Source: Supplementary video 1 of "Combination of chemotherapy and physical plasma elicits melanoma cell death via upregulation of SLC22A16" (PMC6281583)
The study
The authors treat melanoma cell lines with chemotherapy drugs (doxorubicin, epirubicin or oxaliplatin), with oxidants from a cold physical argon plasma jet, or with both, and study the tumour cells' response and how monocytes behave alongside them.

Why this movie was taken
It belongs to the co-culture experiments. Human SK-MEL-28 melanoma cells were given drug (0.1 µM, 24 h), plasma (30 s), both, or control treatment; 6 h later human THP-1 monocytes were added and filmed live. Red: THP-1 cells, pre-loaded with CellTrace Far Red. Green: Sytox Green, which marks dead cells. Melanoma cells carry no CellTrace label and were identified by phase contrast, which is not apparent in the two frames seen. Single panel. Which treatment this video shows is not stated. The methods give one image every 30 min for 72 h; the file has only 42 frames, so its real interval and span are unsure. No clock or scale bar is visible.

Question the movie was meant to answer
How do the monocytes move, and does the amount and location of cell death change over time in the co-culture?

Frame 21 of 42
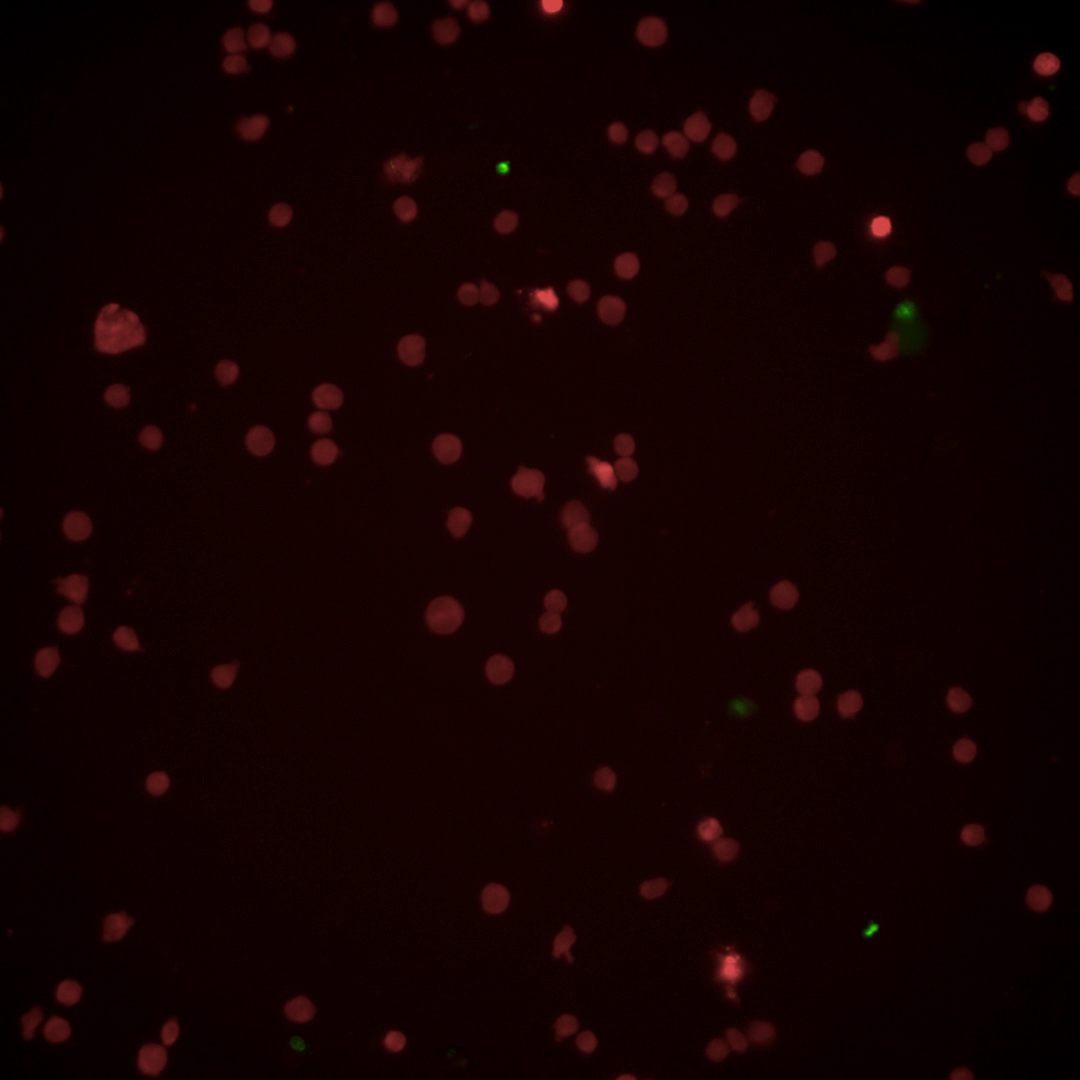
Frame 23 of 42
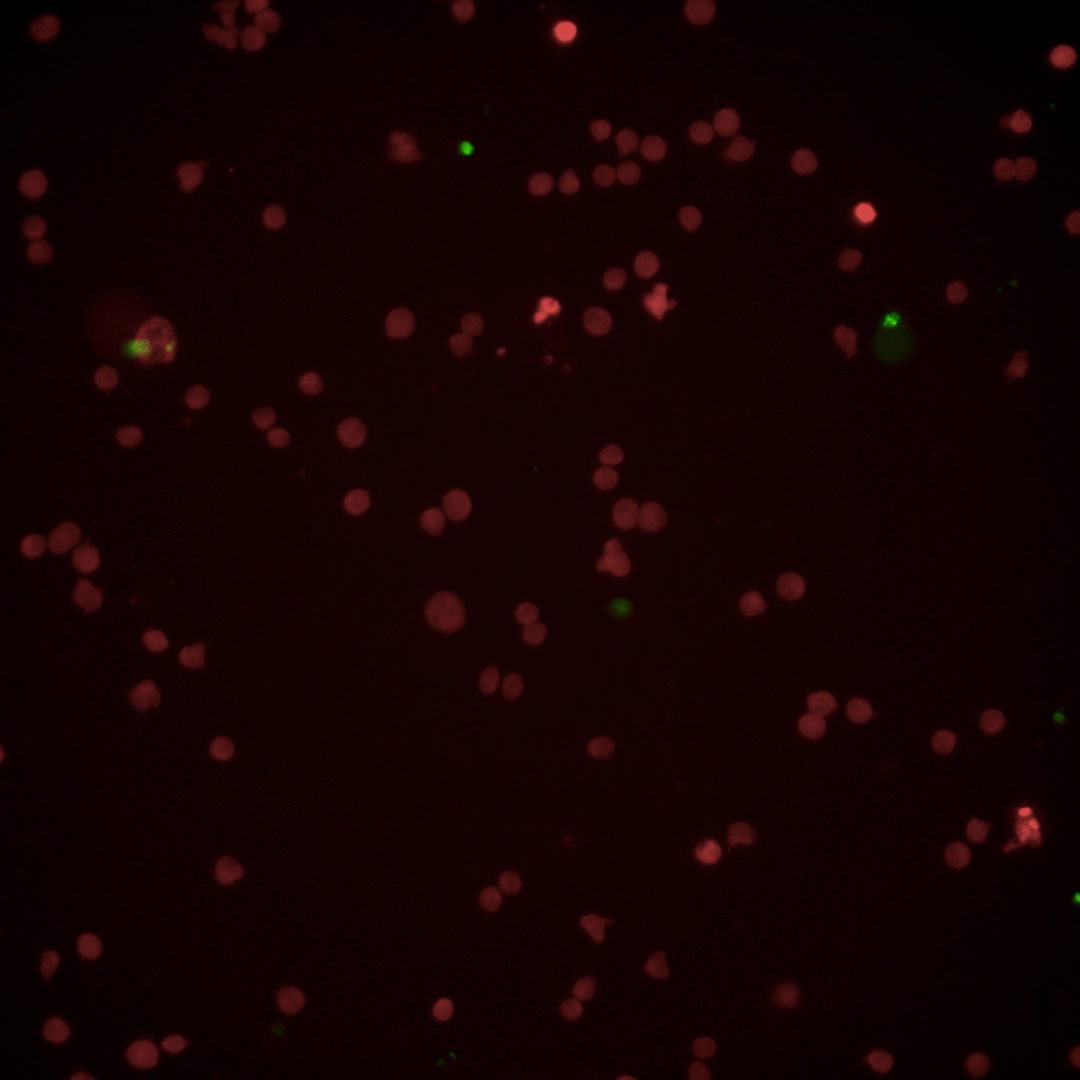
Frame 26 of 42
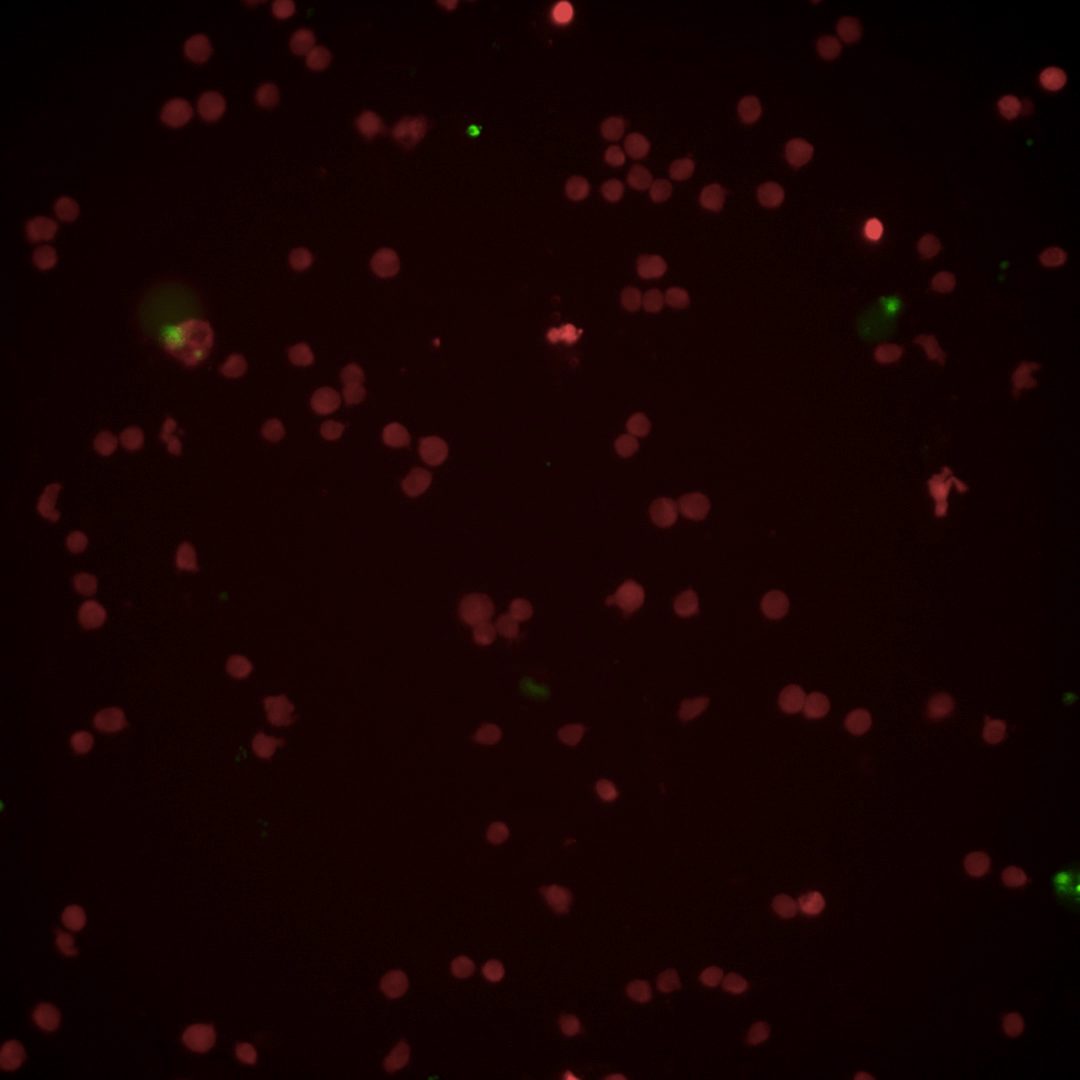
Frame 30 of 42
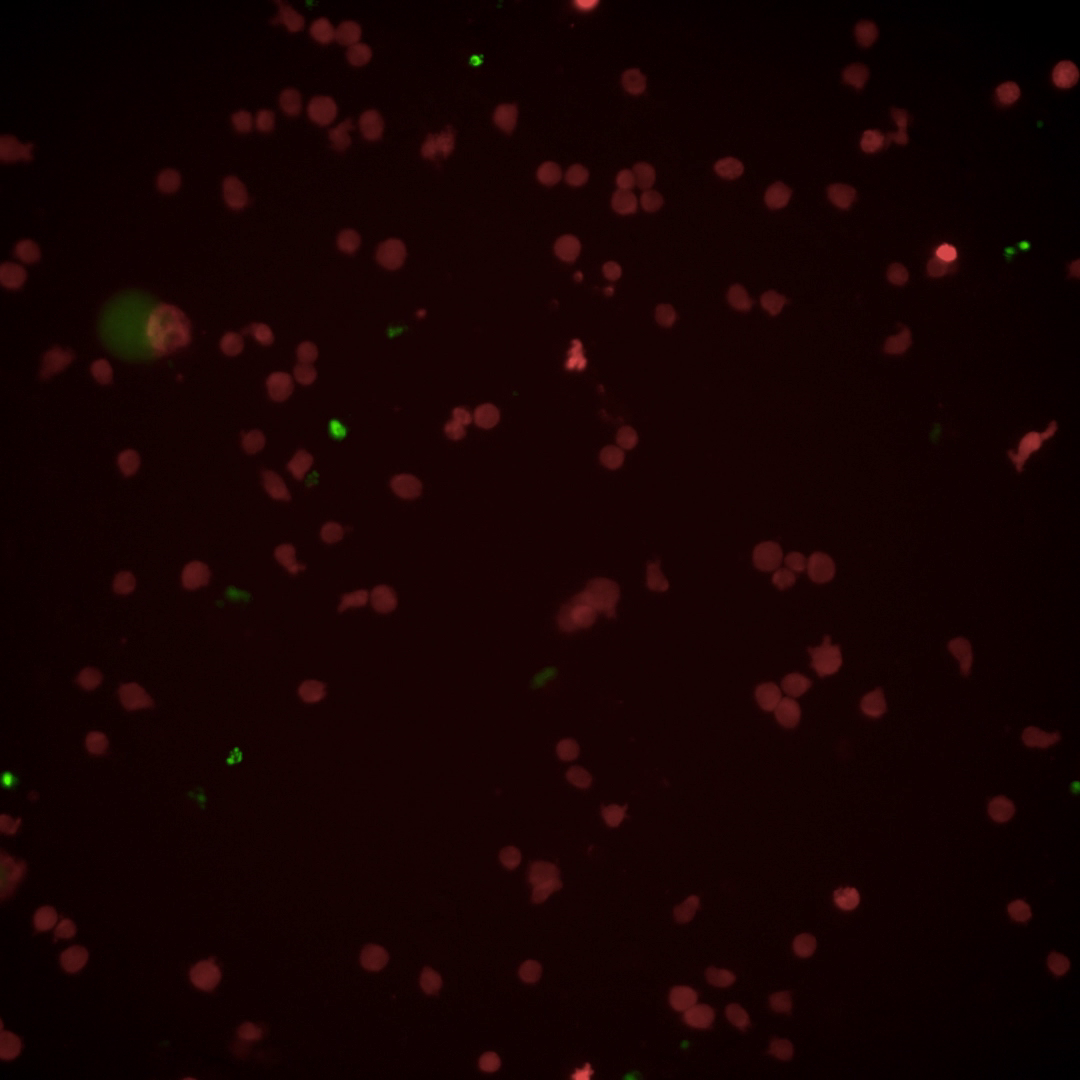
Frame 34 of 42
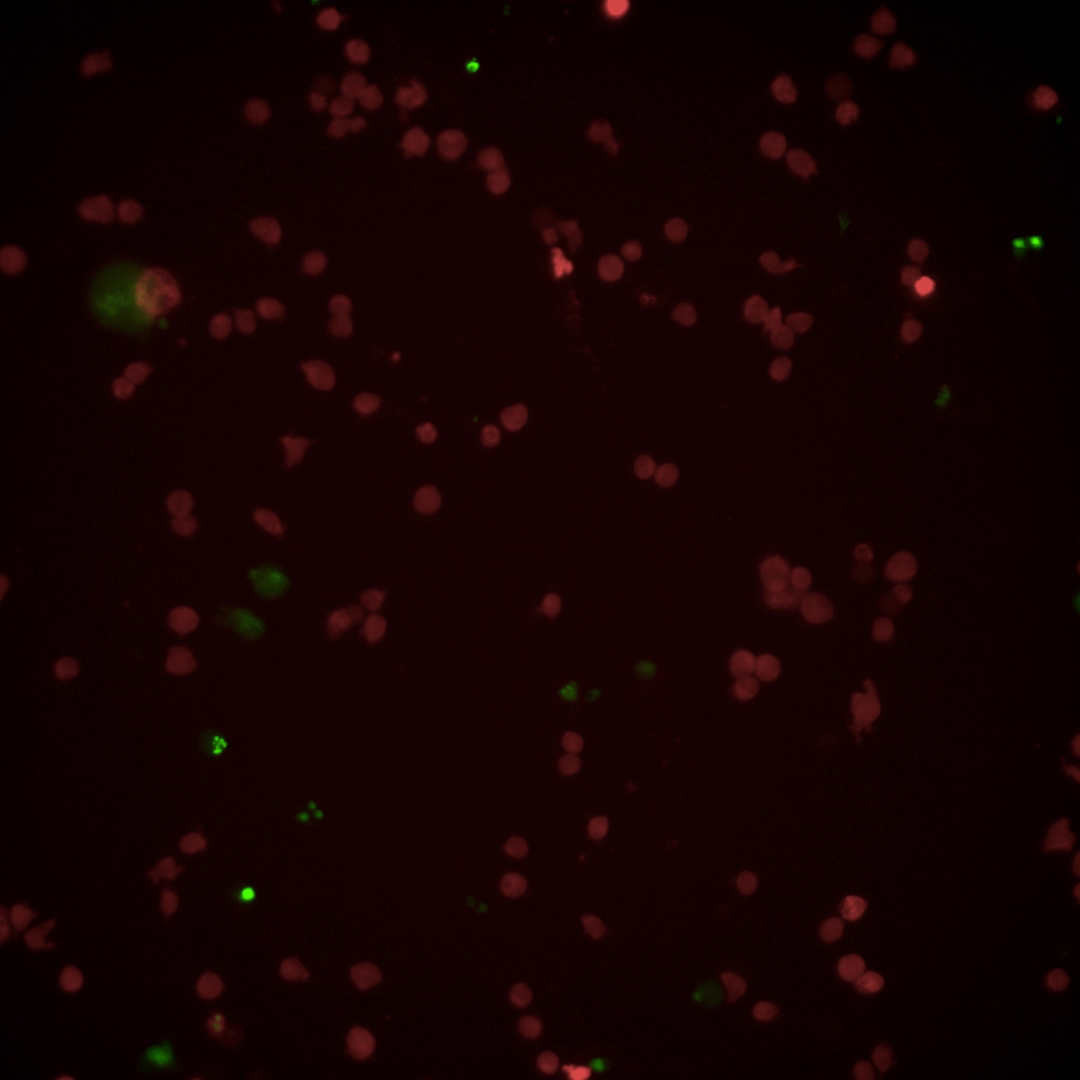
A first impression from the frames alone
A dying giant monocyte swaps CellTrace for Sytox inside one long-lived balloon, with dye entry starting at its neck. Seen: at frame 21 the cell is mottled and excludes Sytox. At frame 22 a dim CellTrace balloon wider than a normal monocyte sits on its side, and Sytox is confined to the junction. By frames 25-30 the balloon has lost CellTrace, gained a Sytox haze and enlarged, while the bright spots in the body vanish. It turns granular from about frame 33 and is still recognisable near frame 41, while the body keeps a CellTrace cage with dark cavities. Known: lytic death can inflate plasma-membrane balloons, and Sytox needs membrane failure. Inference: the breach or chromatin escape lies at the neck, labelled soluble protein leaks out, and the balloon then holds nucleic acid for many frames, so it works as a partial trap and not an open hole. Old monocyte balloons end up Sytox-only and would be counted as unlabelled tumour cells.

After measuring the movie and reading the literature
Monocyte balloon loses label, then gains Sytox
One oversized monocyte blows out a membrane balloon that first holds the cell's own dye, loses most of it, and only then fills with the dead-cell stain; balloons on two ordinary-sized monocytes also turn green, but balloons on two others stay red while filmed.

Limits first: permeability, balloon contents and the breach site cannot be tested in two display-scaled channels, and red loss corrected for glare and size exists for one cell only.

The event is real. An oversized CellTrace-labelled monocyte, mottled from frame 12, excludes Sytox until frame 21. One frame later it carries a balloon wider than itself. Body red falls by about 38k units as the balloon gains about 56k: the direction fits content moving out of the body, but the budget is only rough. Nothing is seen beside the cell at frame 21, so a separate neighbour is unlikely.

In this cell the order is clear. Net balloon red goes from 19 to 10 to 8 over frames 22, 25 and 26, while neighbours fade about 4%; swelling is too small to explain it. Sytox begins as a neck patch, already present at frame 22, plus a spot in the body. Balloon haze rises from about 3 to 31 between frames 24 and 31 as patch and spot vanish, then declines to 11 by frame 41. Bleed-through is excluded by a constant 0.30 ratio in living cells.

How general is it? I followed five labelled monocytes with balloons. In three the balloon gained green: the giant and two ordinary-sized cells. In two it stayed red while filmed, one here and one in video 3. Strict red-before-green order is secure in one of the three, possible in the second and doubtful in the third, which keeps much of its red. A neck patch appears only in the giant. Another enlarged monocyte died with a Sytox flash and no balloon. So neither giant size nor neck entry is a rule. Sytox marks accessible nucleic acid, so the patch need not be the breach.

The proposed miscounting of monocyte balloons as tumour cells is not demonstrated: the three traced balloons still read red late on, unlike 20 of 26 green discs, although earlier red loss in those 20 is not excluded. Unlabelled cells balloon too.

The source paper counts dead melanoma cells and monocyte movement; the passages read and Figs 6 and 7 do not show monocyte ballooning. The nearest opened paper reports balloon-like protrusions with Sytox uptake in pyroptotic macrophages. Ferroptosis work proposes dye entry before release of large contents, opposite to the giant's balloon, while dextran work finds loss in dye-positive cells. I therefore read this as a leaky persistent balloon of lytic death: a known kind, with a clear content sequence in one cell as the new part.

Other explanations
(1) Separate unlabelled cell pressed on the giant: about 10%. For: unlabelled cells here make Sytox balloons; the red budget fits only roughly. Against: balloon starts CellTrace-positive with a matching-direction drop in the body, and nothing is seen there at frame 21. (2) Bleed or focus drift: under 3%; ratio stable at 0.30 in neighbours while the balloon's channels change oppositely. (3) Photobleaching: under 5%; neighbours fall 56 to 53.5 over frames 22-25 while balloon net red falls 19 to 10. (4) Sytox material is an engulfed or attached dead cell, not the giant's nucleus: about 25%, compatible with the main account; the body ends red with little Sytox, mottling precedes by ten frames. Undecided without a nuclear channel. (5) The body survives and only sheds a dying balloon: about 15%; body red is stable after frame 23, but it looks like a reticulated cage.

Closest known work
Nearest: PMC6294780 (opened, passages): pyroptotic mouse macrophages form balloon-like protrusions with loss of membrane integrity and Sytox Green uptake; smaller ions/dyes enter before larger. Same: balloon plus Sytox in macrophage-lineage lytic death. Different: known inducers, minute timing, no balloon contents in the passages read. PMC10987646 (opened, passages): ferroptotic macrophages balloon; wild-type lose balloons by 5 h, NINJ1-deficient keep them; its model has small lesions passing DNA dyes before rupture releases large contents. That order (dye in before large contents out) is opposite to the giant here. PMC8720079 (opened, passages): significant dextran loss only in cells already Sytox Blue-positive; compatible with the neck patch at frame 22. PMC6525174 and PMC6288192, opened passages: lytic THP-1 death without this balloon exchange in what I read. PMC8289853 (opened): dye choice changes apparent permeability. PMC5108337 (not opened, abstract opening): leukaemia cells bud chromatin-filled vesicles. Left as new: the within-balloon sequence, labelled content falling then Sytox haze rising, seen clearly in one cell.

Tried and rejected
Giantness as the requirement: rejected; two ordinary-sized cells convert, and another enlarged monocyte swells at frames 10-12, flashes Sytox at 13 and fades with no balloon. Neck-first entry as a rule: 1 of 3. Conversion as obligatory: 3 of 5; a cell with two balloons stays red over frames 34-41 and video 3's stays red over 25-32. 'Monocyte balloons become Sytox-only and are counted as tumour': not shown. At frame 41, 20 of 26 green discs have red 3.3 or less, one 6.3, five 11-17; the three traced monocyte balloons fall in the last group, though glare from bodies contributes and the giant's outline is impure. The screen begins only once a disc is green, so earlier red loss in the 20 is not excluded. The authors' segmentation cannot be tested. The first screen gave no output and was rewritten; a check outlines in frames 31-35 spill into neighbours. Other dim red objects in a check and small ones near cells in a check were not traced.

